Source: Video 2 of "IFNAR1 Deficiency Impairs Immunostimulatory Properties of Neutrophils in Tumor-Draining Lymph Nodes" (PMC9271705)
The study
The authors inject MOPC mouse oropharyngeal carcinoma cells under the flank skin of mice and examine neutrophils in the tumor-draining lymph nodes, comparing wild-type mice with mice lacking the type I interferon receptor (Ifnar1-/-).

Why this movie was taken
It is one of two movies used to look at neutrophils and T cells together in the living node. A surgically exposed inguinal lymph node of an anaesthetised Catchup-IVM-red mouse is imaged by two-photon microscopy, for tumor-bearing mice on day 14 after tumor injection. Red: neutrophils (tdTomato). Green: T cells, labelled by intravenous FITC anti-CD3 antibody 30 min before imaging. Grey: lymph node tissue (second harmonic signal in the methods, autofluorescence in the figure legend). Single panel, 3D rendering. The file has no descriptive caption; from the figure order it is probably the tumor-bearing Ifnar1-/- mouse, with Movie 1 the wild type, but this is unsure. Imaging sessions lasted 15 min; no clock or scale bar is visible in the frames supplied.

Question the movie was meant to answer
Do neutrophils and T cells come into contact in the node, how often, and does this depend on IFNAR1?

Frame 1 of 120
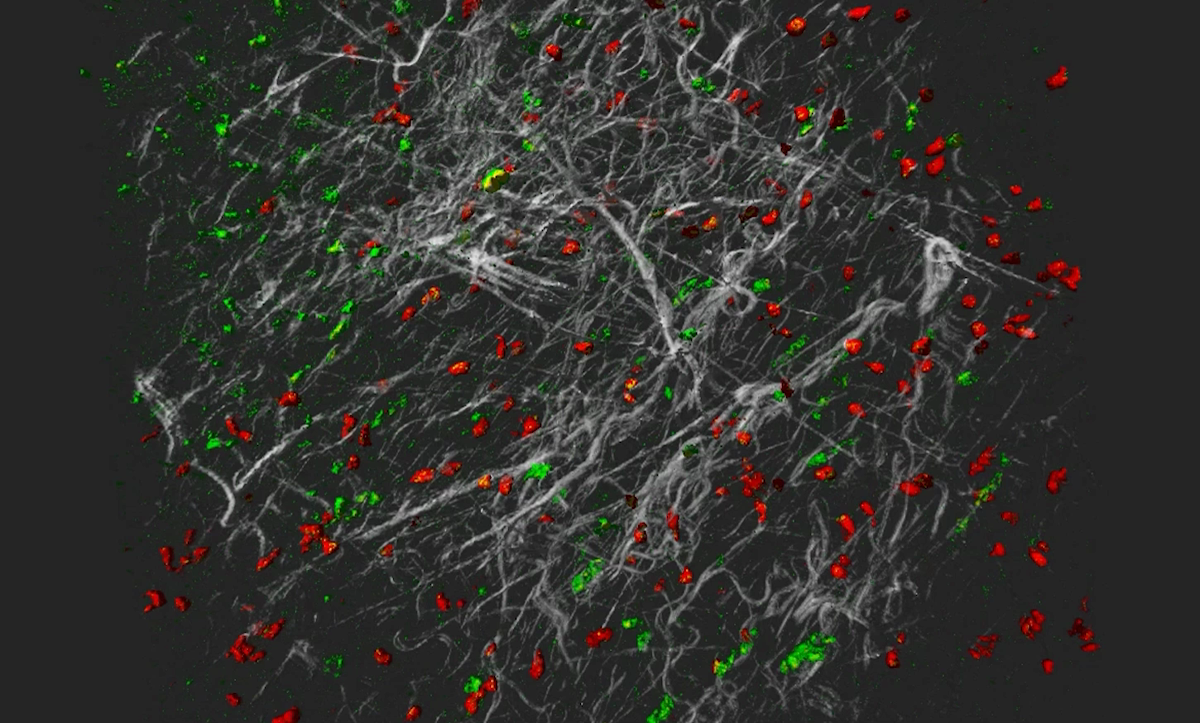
The inguinal node drains the flank where the MOPC tumor was injected, receiving its lymph, antigens and migrating cells. T cells normally enter from blood through high endothelial venules and crawl along the stromal network, scanning dendritic cells for antigen. Neutrophils are scarce in a resting node but, in other inflammation models, enter through these venules or afferent lymphatics. There they can touch T cells and either support or suppress them; type I interferon signalling through IFNAR1 is one candidate for setting that balance.

Here neutrophils, reporting Ly6G-driven tdTomato, are already abundant: most sit singly among the fibres, with a few small clusters, and their shapes run from rounded to elongated, the latter suggesting crawling. The dense wavy fibres and thicker bundles are probably collagen of the capsule and outer cortex, so this may not be the deep T-cell zone. Anti-CD3-labelled T cells look sparse for a lymph node, probably because of this location and incomplete antibody labelling; the finest specks on one side are too small for whole cells.

Several neutrophils lie directly beside T cells, and a few bodies carry both signals. In a projected volume, these could be contacts, cells stacked in depth, or antibody taken up by neutrophils. Only shared movement or persistence over time can help separate these.

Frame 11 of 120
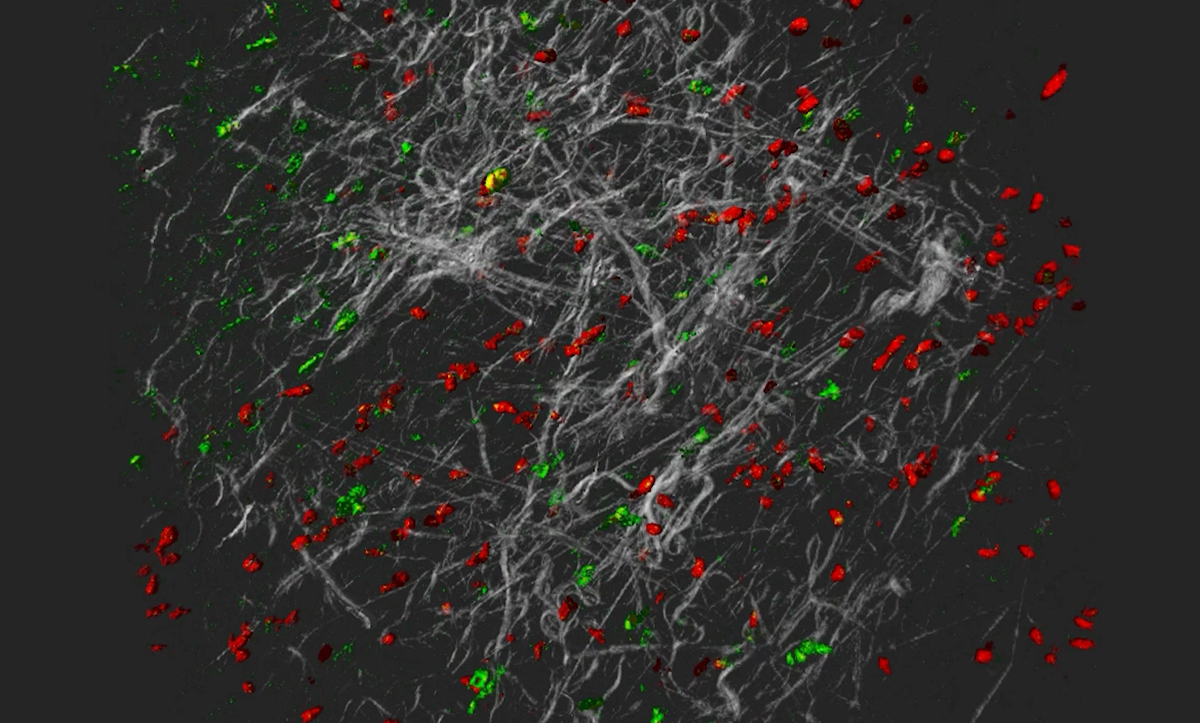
Neutrophils crawl slowly here, while many anti-CD3-labelled T cells stay put. The neutrophil pattern shifts but is not scrambled: just over half of the neutrophils have a neutrophil within about one cell length of their earlier place, against about one in seven by chance. Typical offsets are about half a cell length or more, in no shared direction, so this is individual crawling rather than the node carrying them along. In vaccinated nodes, neutrophils likewise mix slow or arrested phases with patrolling [PMC6881817]. Slightly more neutrophils look elongated, mostly parallel to the dominant fibre direction, fitting amoeboid crawling. Several form a loose row in the upper cortex beside the main forked bundle, perhaps sharing a path along fibres or a vessel, but no vessel is labelled.

Some fibre bundles changed in sharpness, so the node probably shifted in depth, and some neutrophils may simply have entered or left the imaged volume. T-cell slowness is tentative: node T cells usually crawl briskly, above 10 µm/min [PMC4865483], and anti-CD3 binding could itself slow them.

The brightest double-signal body has stayed in place, making a chance overlap of passing cells less likely; a stable contact or one cell carrying both signals remains possible.

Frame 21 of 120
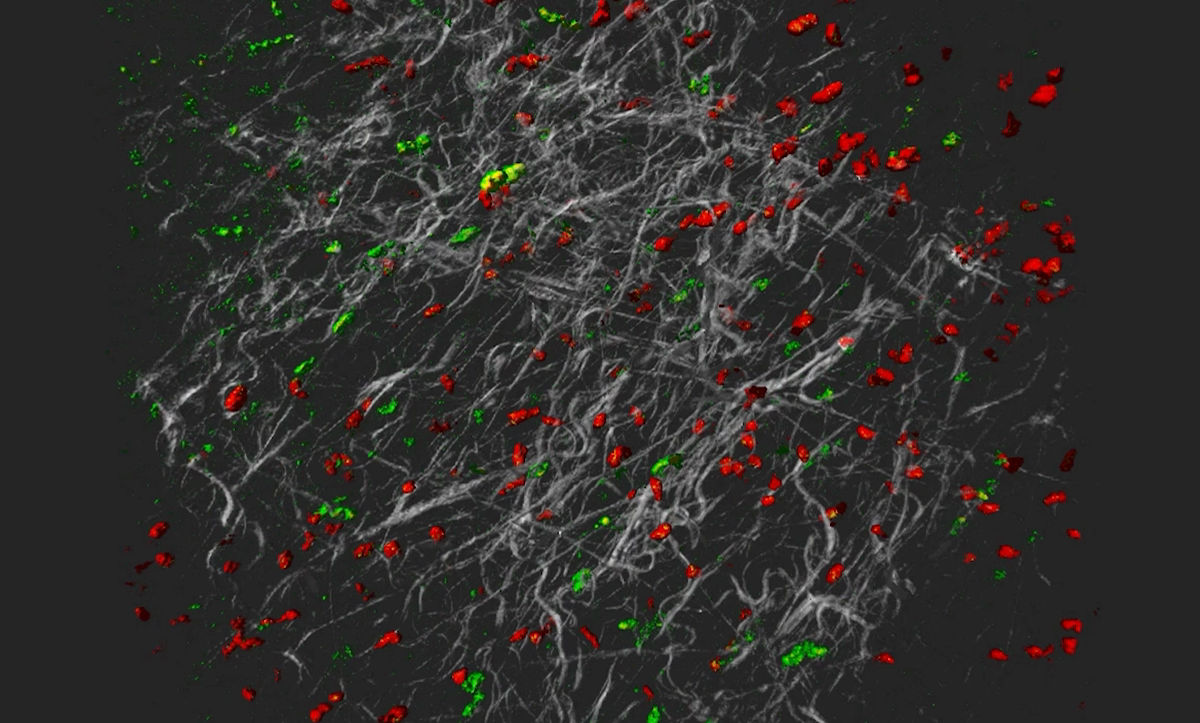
Neutrophils continue their slow, local rearrangement around more stationary T cells. About half of the neutrophils again have a neutrophil within one cell length of where one was, far more than chance. About 60% of the larger anti-CD3-labelled bodies reappear in nearly the same place, so simple sideways drift cannot explain the neutrophil changes. If these volumes are about a minute apart, which is unsure, a typical step of roughly half a cell length would be slow crawling of several µm per minute. The forked fibre bundle and the knobbed end of the thick bundle have faded, however, so a depth shift probably also swaps some cells in and out of the volume.

The upper-cortex neutrophil row persists but is looser, so a shared path remains plausible. Neutrophils as a population are as elongated as before and still lie mostly parallel to the fibres.

The persistent double-signal body has lengthened by gaining a second lobe, with a neutrophil-only portion beside it. This fits a T cell and neutrophil in lasting contact slightly better, though one neutrophil carrying antibody remains possible.

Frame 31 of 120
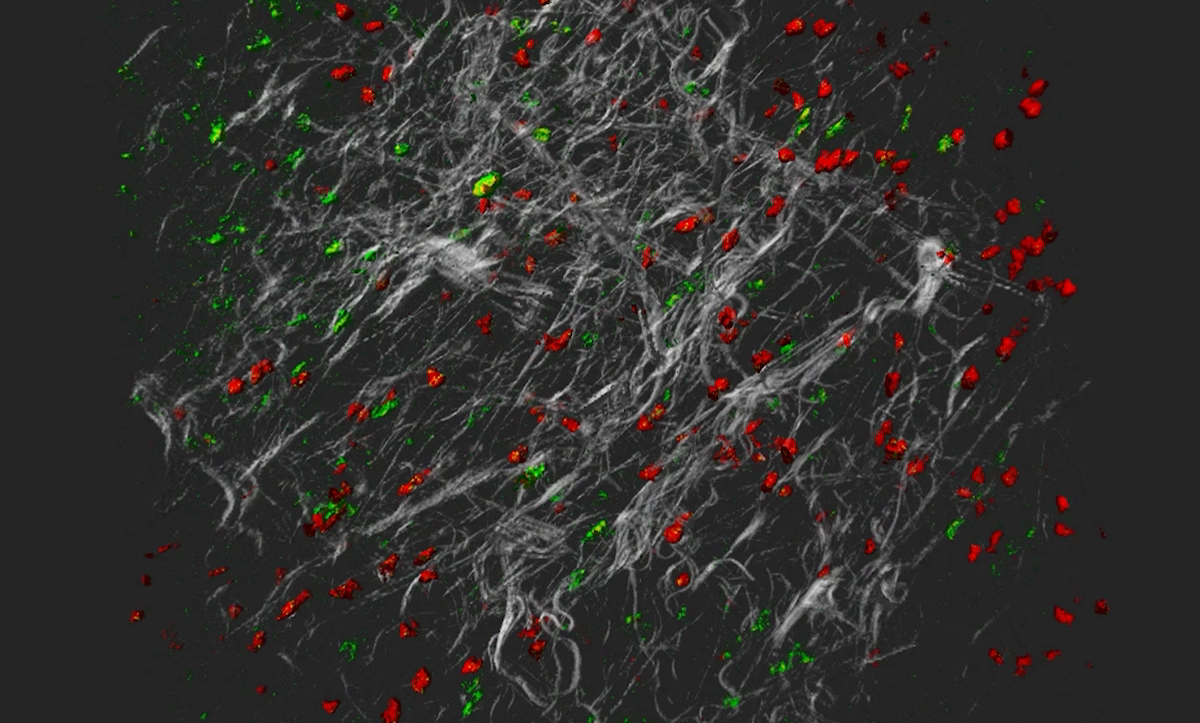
Neutrophils keep redistributing in small steps around a framework of nearly stationary T cells. About half still lie within a cell length of an earlier neutrophil, while the upper-cortex row has broken into scattered cells, weakening the case for a shared path. Neutrophils remain elongated parallel to the fibres, yet their apparent steps show no preference for that axis, so fibre guidance is only a possibility. One neutrophil on the thick bundle has held its place, within about a third of a cell length, in all four volumes so far. It may be adherent there, so not every neutrophil is mobile.

The thick bundle's rounded knob is back, and a dense fibre patch has appeared. Collagen cannot be rebuilt this fast, so the imaged depth probably moves back and forth, perhaps with breathing. Some cell turnover, including the elongated T cells now seen near the upper neutrophil cluster, may have the same cause.

The double-signal body has become compact, with a small neutrophil portion still beside it. Its persistence favours a stable association, but its shortening could be partial loss from the volume. At the lower left, neutrophils overlap a stationary anti-CD3-labelled body more fully than before. That body spans about three neutrophil lengths, too wide for one T cell, so it may be a group of T cells or a macrophage or dendritic cell.

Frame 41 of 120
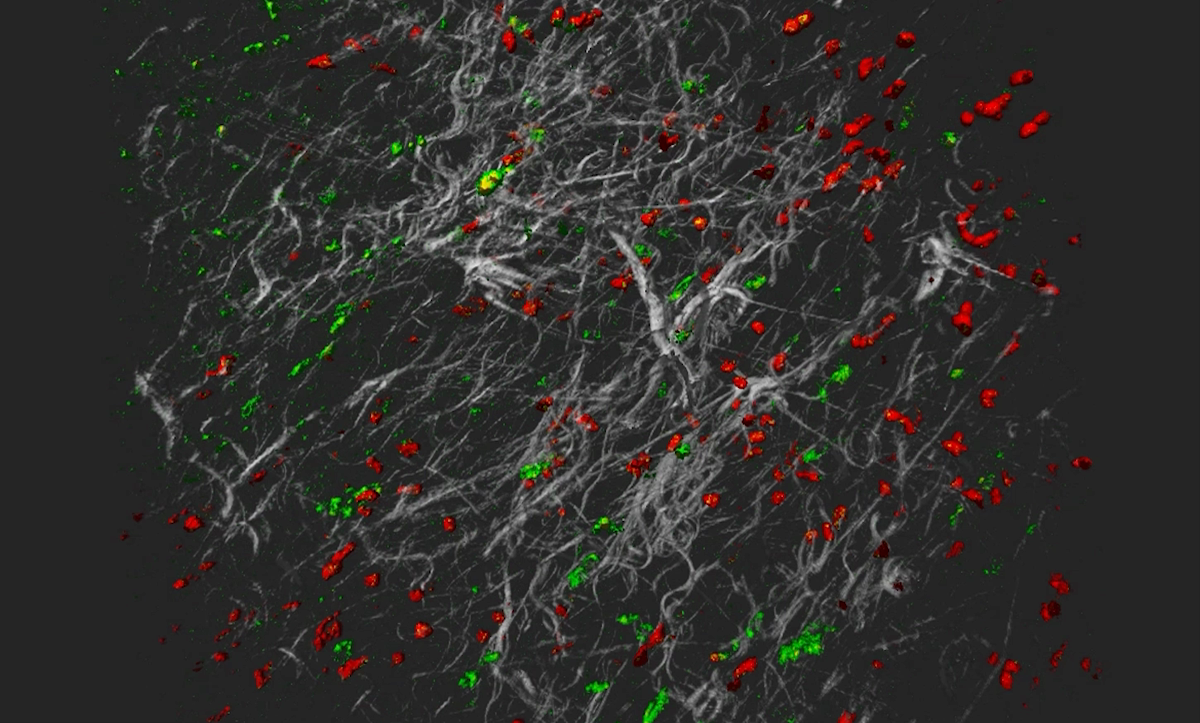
Neutrophils abruptly lose their earlier arrangement. Only about a quarter now have a neutrophil within a cell length of an earlier one, close to chance, whereas about half did in each previous step. T-cell-marked bodies and fibres carry over about as well as before, so a depth shift alone does not explain it. Either neutrophils moved faster, or more time passed before this volume was recorded; the frames cannot separate these, and individual neutrophils can no longer be followed.

Near the edge, a T cell that had a neutrophil against it now stands alone in almost the same place, as expected if the neutrophil crawled off. At the lower left, neutrophil signal still overlaps the stationary body, but at a different part, so the cell may have slid along it or been replaced.

The double-signal body persists and has lengthened again, while the adjoining neutrophil signal now lies on the opposite side. This suggests a stable core with changing neighbours.

Several upper-cortex neutrophils are elongated along a similar axis, consistent with crawling guided by fibres or a shared cue. Beside the knobbed bundle, neutrophil signal forms a joined, curved file, perhaps around a structure that is not labelled. The neutrophil that seemed adherent on the thick bundle is no longer fixed: an elongated one lies about a cell length away. The forked bundle is back, so depth still varies.

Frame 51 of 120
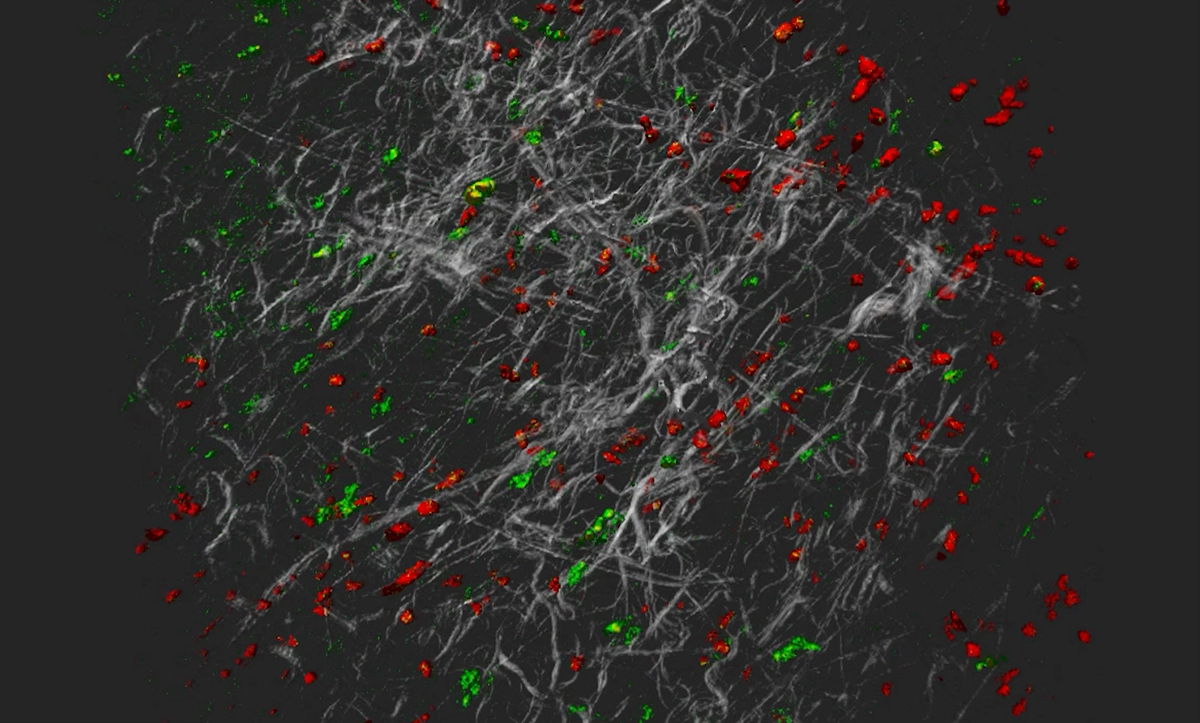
Neutrophils continue to redistribute around T-cell-marked bodies that barely move. Many anti-CD3-labelled bodies in the lower and central tissue shift only slightly, in much the same direction, suggesting the node carried them rather than that they crawled. The neutrophil arc near the knobbed bundle has gone, replaced by a loose oblique file beside a now broader, frayed bundle. Other neutrophils lie along a diagonal fibre strand at lower left, in keeping with fibre-guided crawling. Because the forked bundle has faded again, a depth shift could also explain some of this exchange.

The double-signal body persists, moving only with its surroundings, while the adjoining neutrophil signal is back on its other side. This strengthens the idea of an anchored core with changing neighbours. The core need not be a T cell held by a neutrophil: a sessile macrophage that captured antibody and neutrophil material would look similar. Antibody capture by such cells could also explain some of the other stationary "T cells". At lower left, the neutrophil overlap has shrunk, so that association may be ending.

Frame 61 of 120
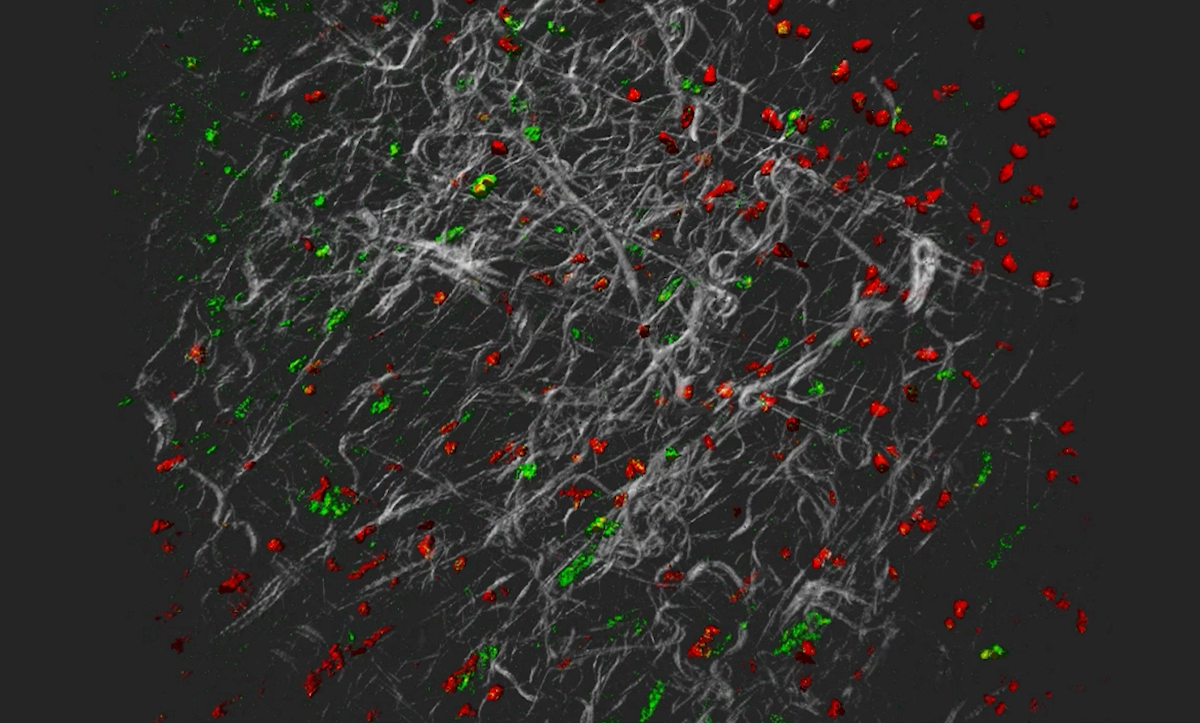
Neutrophils keep changing partners around the anti-CD3-labelled bodies. In the lower tissue, neutrophils now lie against at least two labelled bodies that had no obvious partner before. At the lower left, neutrophil signal again covers part of the stationary body, so my suggestion that this association was ending was premature; the same cell may have stayed, or another may have replaced it. Because the knobbed and forked bundles are sharp again, a depth shift could also create some of these pairings.

The anchored double-signal body has lost its adjoining neutrophil but keeps most of its mixed core, which has shrunk only modestly. The mixed signal therefore does not depend on that neighbour. This fits a stationary body with its own internal signal, such as a macrophage holding antibody and neutrophil material or one that is autofluorescent, at least as well as a T cell visited by neutrophils.

The oblique neutrophil file near the knobbed bundle has dispersed into mostly compact, separate cells, so such files seem transient. One neutrophil near the edge appears to hold its place, although positions now match little better than chance, so a different cell could have taken it.

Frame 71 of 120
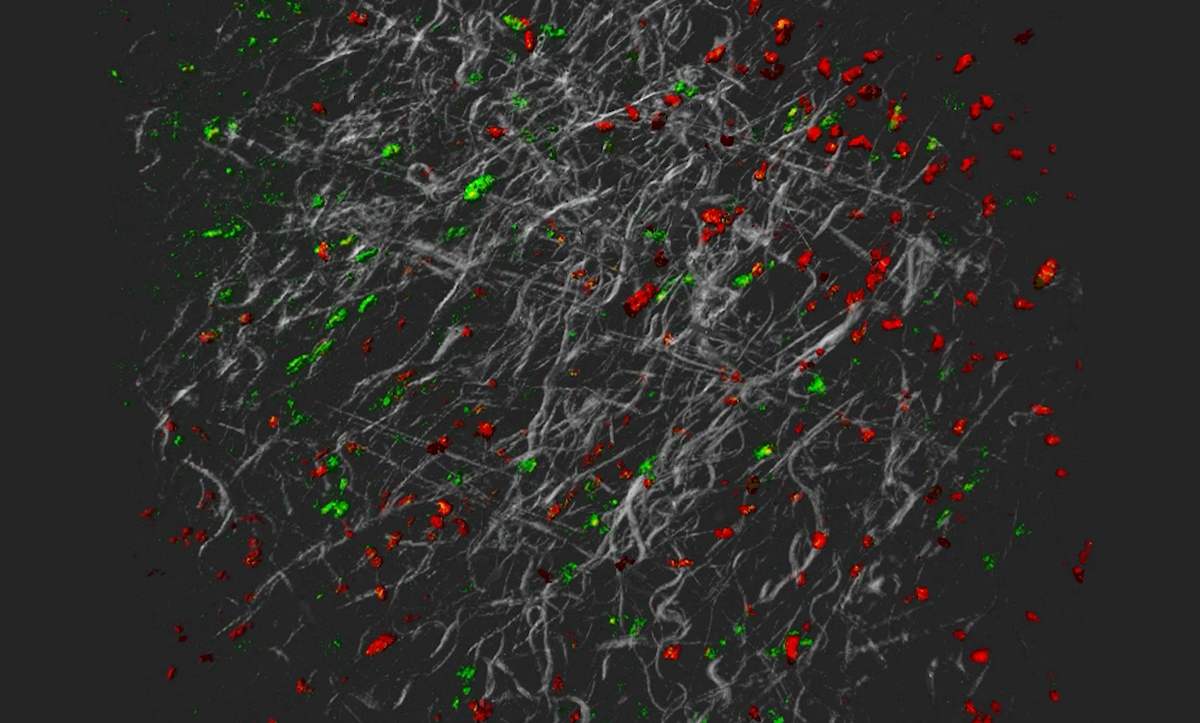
Neutrophils keep turning over around anti-CD3-labelled bodies that stay anchored. In the upper cortex, several labelled bodies hold nearly the same positions while the neutrophils beside them change. One near the centre, previously alone, now has a neutrophil against it. The long-followed double-signal body is in place but has abruptly lost most of its mixed signal, leaving it almost purely anti-CD3-labelled with a speck of overlap. That weakens the idea of one neutrophil carrying antibody. A neutrophil on or behind a T cell may have left, or the mixed part of a macrophage may have moved out of view.

Several neutrophils now form a short chain at the end of the thick bundle, beside the knobbed one, where there were only two or three. A small group also appears nearer the centre. These could be brief gatherings at a local cue, but a new plane could also reveal them.

The knobbed bundle has frayed, and labelled bodies dimmed in the lower tissue while others brightened at upper left, so the imaged depth probably shifted unevenly. The lower pairings lost here therefore cannot be counted as separations.

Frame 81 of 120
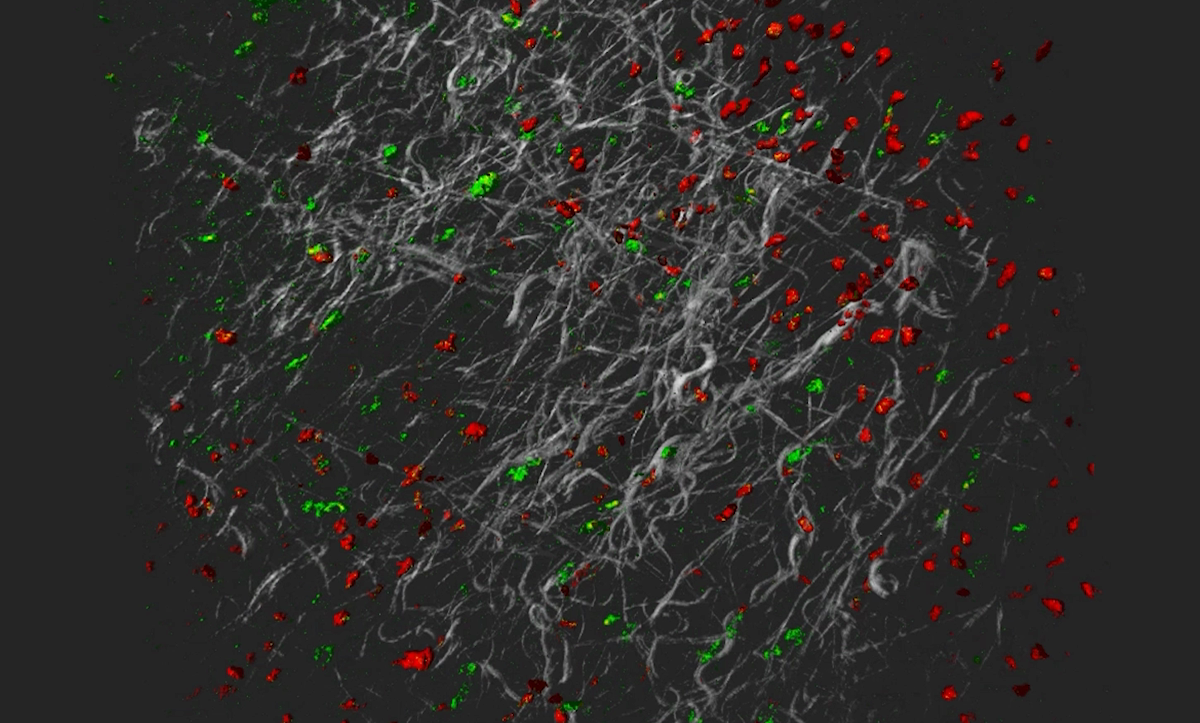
Neutrophils are now most crowded at the end of the thick bundle, while their associations around more stationary anti-CD3-labelled bodies loosen elsewhere. The short chain there has become a tighter cluster of about seven or more neutrophil bodies, roughly double the previous volume, with several small ones on the bundle's tip and two larger ones just below. The site has held neutrophils over two volumes, but because their positions match little better than chance, they need not be the same cells. The site could be a local chemotactic stop or an unlabelled vessel, or some cells may have come into depth.

Nearer the centre, the small neutrophil group has broken up, and two labelled bodies that had neutrophils beside them now lie nearly alone in about the same places, as expected if the neutrophils crawled away. A pairing in the upper cortex persists, with the neutrophil signal mostly at one end of the labelled body, so contact durations probably vary. The long-followed body remains anchored and shows almost no neutrophil overlap.

A coiled fibre newly visible near the centre again suggests a depth shift, so some apparent separations may be neutrophils leaving the imaged volume.

